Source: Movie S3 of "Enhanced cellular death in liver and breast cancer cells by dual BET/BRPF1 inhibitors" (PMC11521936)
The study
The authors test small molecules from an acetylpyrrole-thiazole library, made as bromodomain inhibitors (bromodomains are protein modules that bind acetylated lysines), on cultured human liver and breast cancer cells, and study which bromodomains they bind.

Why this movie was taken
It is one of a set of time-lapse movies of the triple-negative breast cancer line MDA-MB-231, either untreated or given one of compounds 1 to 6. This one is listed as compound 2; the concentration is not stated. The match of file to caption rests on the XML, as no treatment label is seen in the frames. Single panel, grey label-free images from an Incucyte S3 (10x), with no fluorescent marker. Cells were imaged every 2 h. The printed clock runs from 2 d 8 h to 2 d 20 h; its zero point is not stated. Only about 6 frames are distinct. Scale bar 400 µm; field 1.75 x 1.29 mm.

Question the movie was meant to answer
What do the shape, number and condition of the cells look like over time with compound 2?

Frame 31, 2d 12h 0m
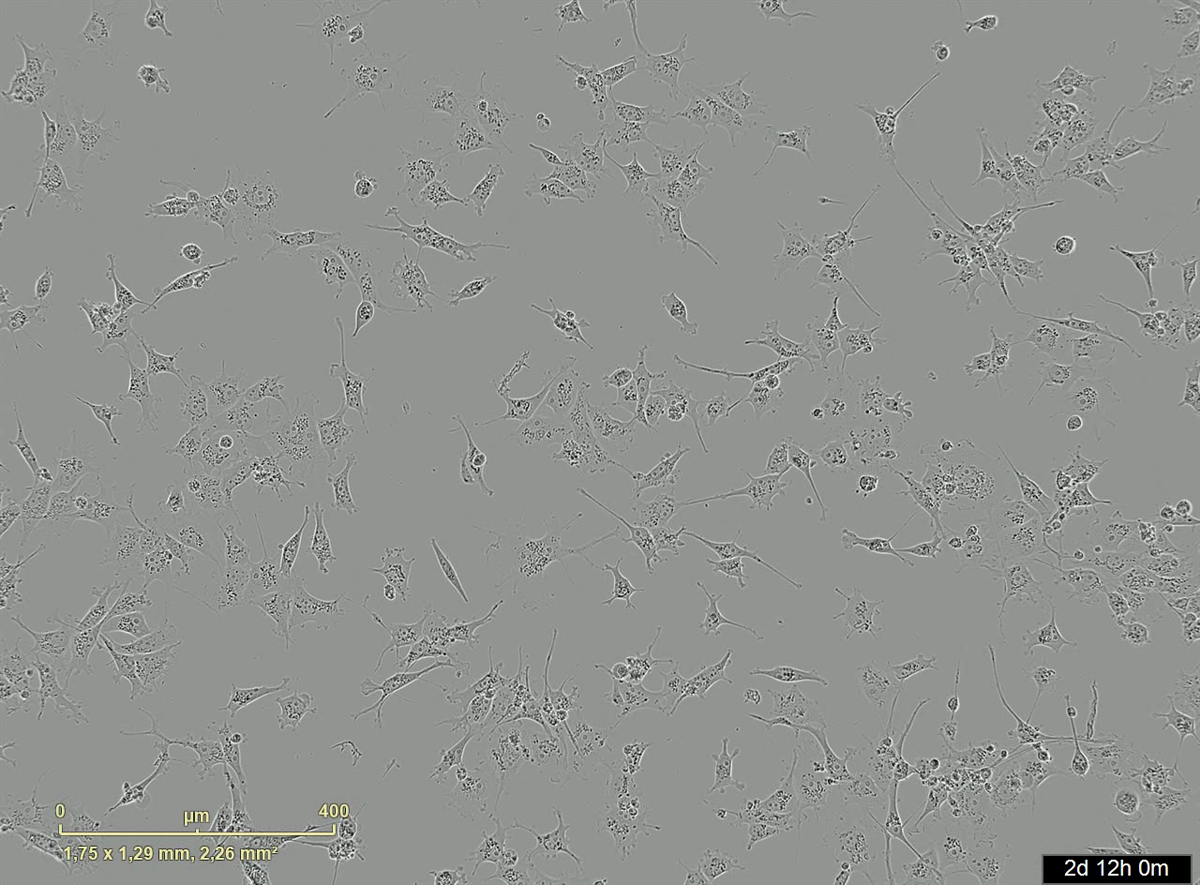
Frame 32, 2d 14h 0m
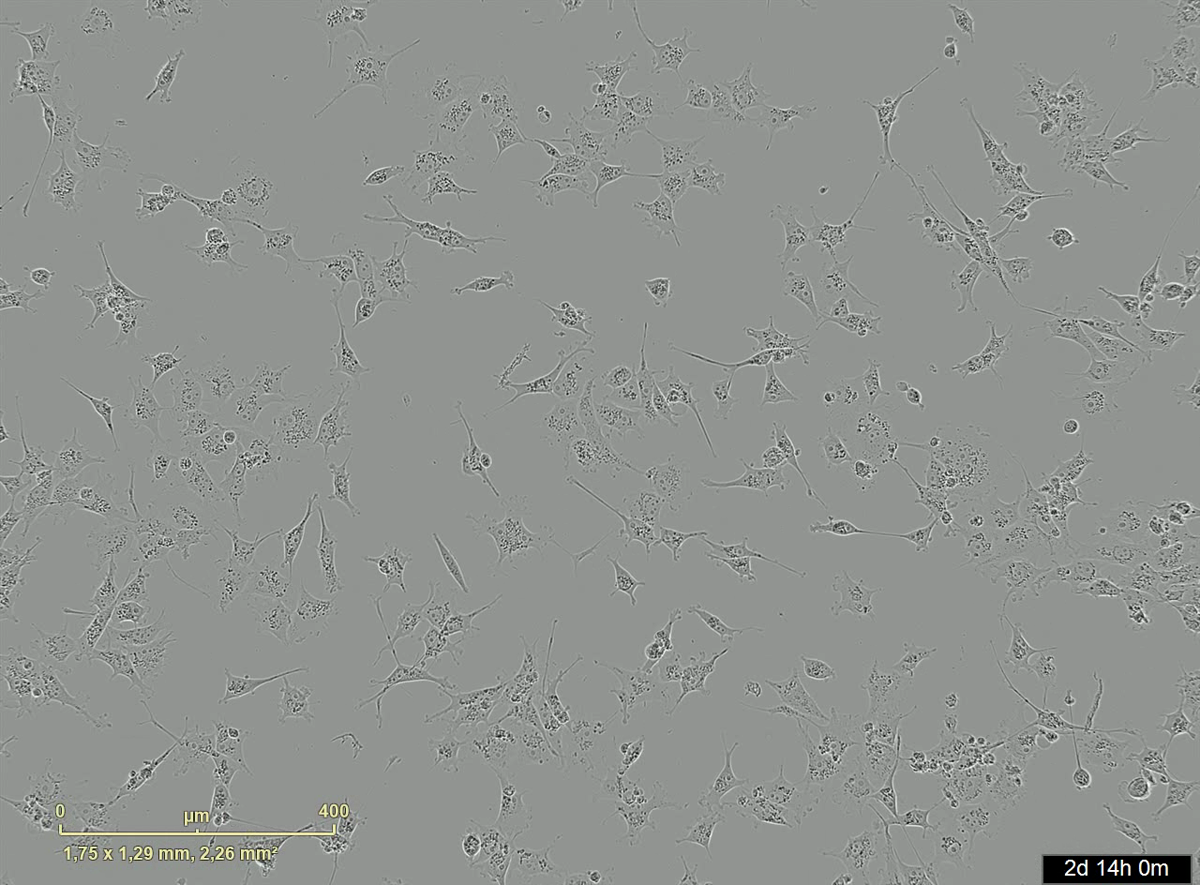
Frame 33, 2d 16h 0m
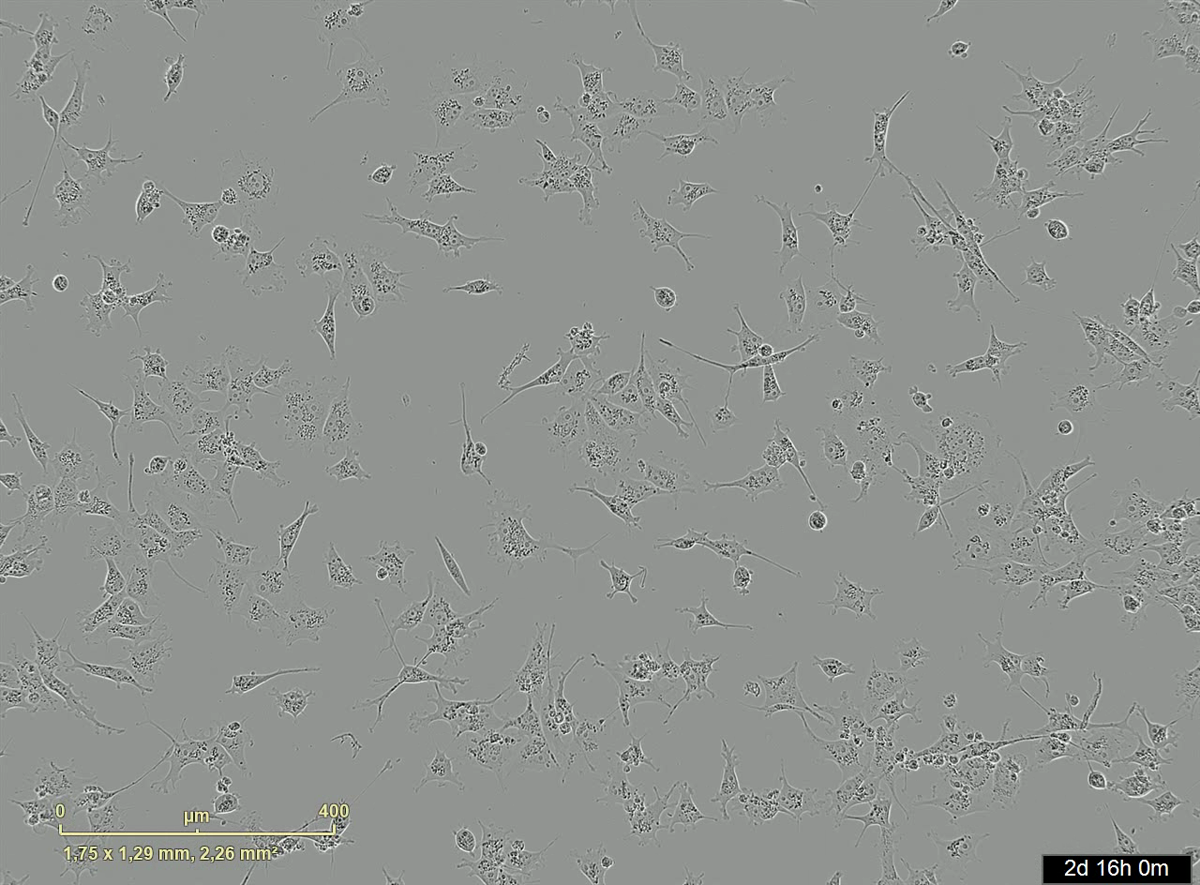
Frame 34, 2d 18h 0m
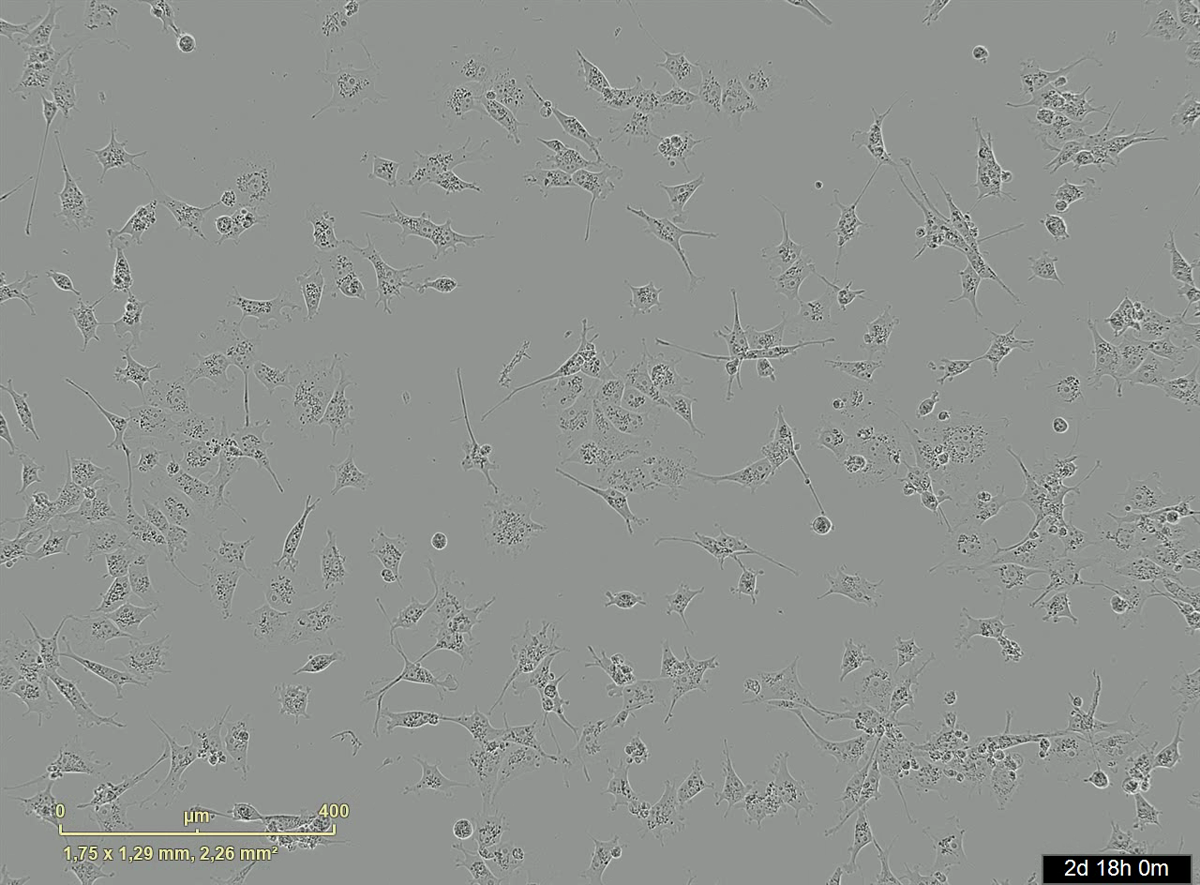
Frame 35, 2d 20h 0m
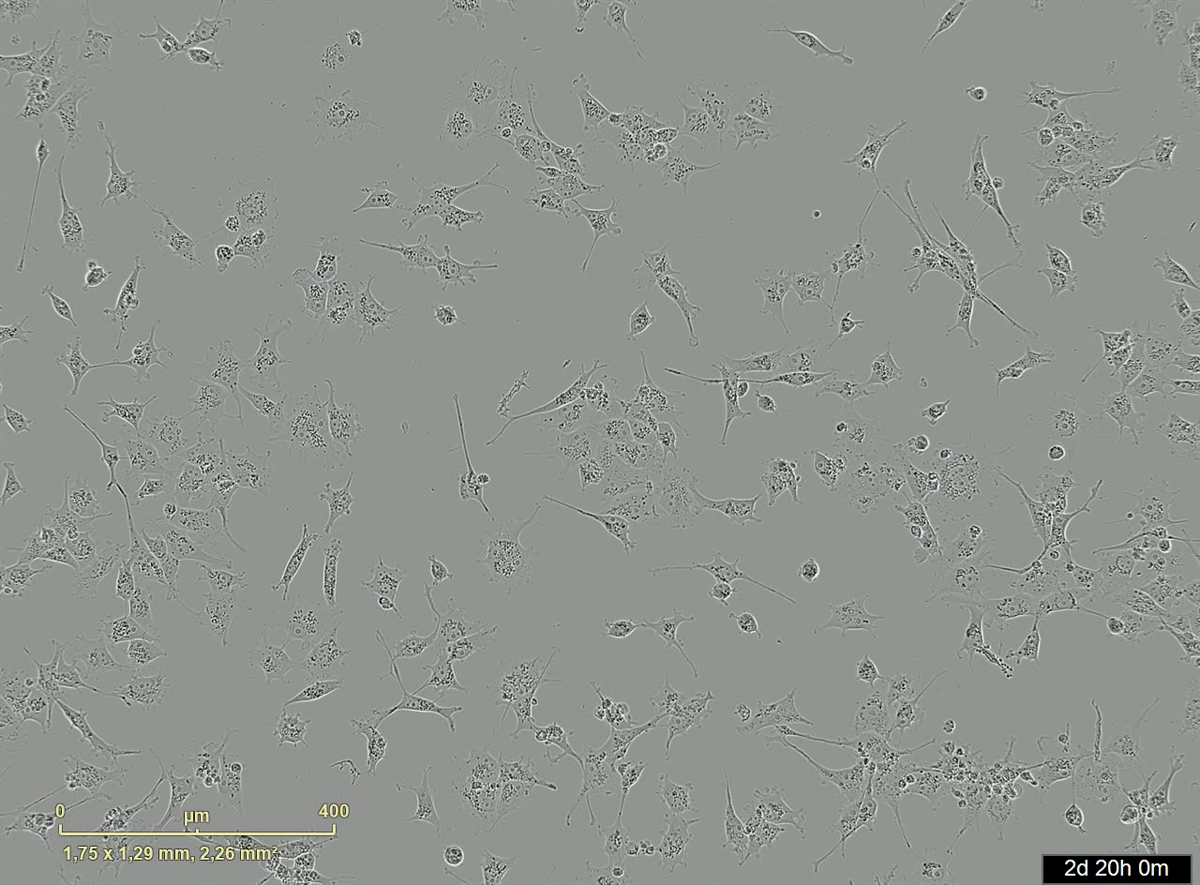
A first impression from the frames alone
Cells round up and then re-spread as one cell, with no obvious sister. Seen: several balls flatten into one spindle or spiky cell within 2 to 4 h, and other spread cells become balls. At the upper left a spindle becomes a ball and is apparently a spindle again. Known: a completed division should leave two spreading daughters. Inference: the cells either release and regain adhesion repeatedly, or leave mitosis without dividing (slippage or failed cytokinesis). The second route would link rounding to the flat cell count and produce larger, polyploid cells. The 2 h gaps leave both open.

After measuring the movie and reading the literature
Late rounding is probably not failed division
Late in the movie two or three isolated breast cancer cells given compound 2 ball up and flatten again with no sister cell in view, whereas in the first day a separate and stronger effect, missed by the first reader, is that 37 of 60 newly rounded cells stay round for three or more 2-hour frames, against 0 of 95 untreated.

First, what could not be tested: there is no DNA marker, frames are 2 h apart, there is one field per condition, the dose is unstated, and the untreated well is confluent by the cited frames. No calls remained for more tests.

The reader saw cells ball up and flatten as one cell late in the compound 2 movie. I confirm this in two isolated cells. Cell C is spread, then a blebbing ball, then a spindle, partly rounded again, then flat, with no second cell; cell B goes spindle, ball, spindle. Cell A may round twice 6 h apart, if it is one cell. One look-alike fails: the ball at (191,252) stays a ball on a spread neighbour. Another large ball persists for at least three frames, and one pair may be a real division.

Interphase rounding and re-adhesion, a described behaviour (PMC10165398), fits the blebs, the retained processes and the staged rounding. Late balls are smaller on average (20.4 against 23.3 um), but some were counted repeatedly, and cell C is as large as a mitotic cell. Slippage is therefore unsupported rather than excluded, and a link to treatment is untested.

The file covers 68 h, and the first day holds the stronger effect. Of newly rounded untreated cells, 0 of 95 lasted three frames. With compound 2 it was 37 of 60, compound 3 52 of 109, compound 4 40 of 66, compound 6 0 of 14, and compound 1 21 of 87. Not every treated cell is delayed: 15 of 60 with compound 2 lasted one frame. Early balls match untreated mitotic size. On a shuffled sheet, 16 long-lived compound 2 balls gave 6 multi-part exits, 5 deaths, 1 normal and 4 unclear; compound 4 gave 5 multi-part, 1 lobed, 1 death, 1 normal and 4 unclear of 12; untreated gave 13 normal and 3 unclear of 16. Scoring was by one reader, and some tracks had been seen before.

Seen: long rounding and odd exits. Inferred: that these are delayed mitoses. Untested: the target, and whether this causes the plateau in covered area near 47%.

The source text read, Figure 1 and a keyword search of the supplement report shape change, growth arrest and death, not rounding time. Other figures, by caption, concern Huh7 co-treatment or crystal structures and were not viewed. Seven searches found related antimitotic and BRD4-Aurora B work, but nothing on this series. The late finding is probably ordinary; the early one deserves a histone-reporter repeat with JQ1 and GSK6853 alongside.

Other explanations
- Late slippage (about 12%): predicts single-cell exit, as seen. Against: blebs, staged rounding, A's possible second rounding. C's mitotic size leaves it open.
- Missed sister or identity swap (about 15% for any one event): shown for the ball at (191,252); less likely for B and C.
- Early balls are dying cells: 5 of 16 sampled compound 2 exits fragment, but 6 of 16 re-spread in several parts, and sizes match mitotic cells.
- Early balls are poorly attached interphase cells: possible without stain; less likely because they are smooth, mitotic-sized and exit in parts.
- Tracker artefact: unlikely; the same tracker gives 94/95 single-frame dwells in untreated.
- Mechanism of the delay (none tested): off-target spindle or mitotic kinase action; BRD4-Aurora B; BET/BRPF1 inhibition. Compound 6 gives 0/14 with slowed growth, but 14 is few (up to about 20% prolonged is still compatible) and doses may differ.

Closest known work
Nearest paper opened: PMC10165398 (passages). Interphase cells actively round after partial loss of adhesion, and can re-spread. Same: rounding outside mitosis. Differs: Accutase/EDTA trigger, different setting. This makes the late finding ordinary; what is left as new is only the early prolonged rounding with these compounds.
Source PMC11521936 (opened): same movies; shape change and death, no rounding dwell.
Seen as search abstracts only, not opened: PMC10602348 (microtubule poisons give multipolar divisions in breast cancer cells); PMC12443052 (BRD4 regulates Aurora B); PMC3342290 (anti-mitotic drugs release Brd4 from chromosomes); PMC5386699 (BET plus polo-like kinase inhibitors in basal-like breast tumours; opening refused at the call limit). No paper on prolonged mitosis was opened, so novelty of the early effect rests on searches alone.

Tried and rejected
Late re-spreading as mitotic slippage: not supported, not excluded. Ball at (191,252) as a re-spreading cell: rejected. Small size as a general argument against late mitosis: weakened, because cell C is mitotic-sized. Spliced frames: only 35-36 repeat. Late treated-versus-untreated rate: not possible, control confluent. Polyploidy, nuclear number and metaphase bars: not counted. Exits in compounds 1 and 3: not scored.

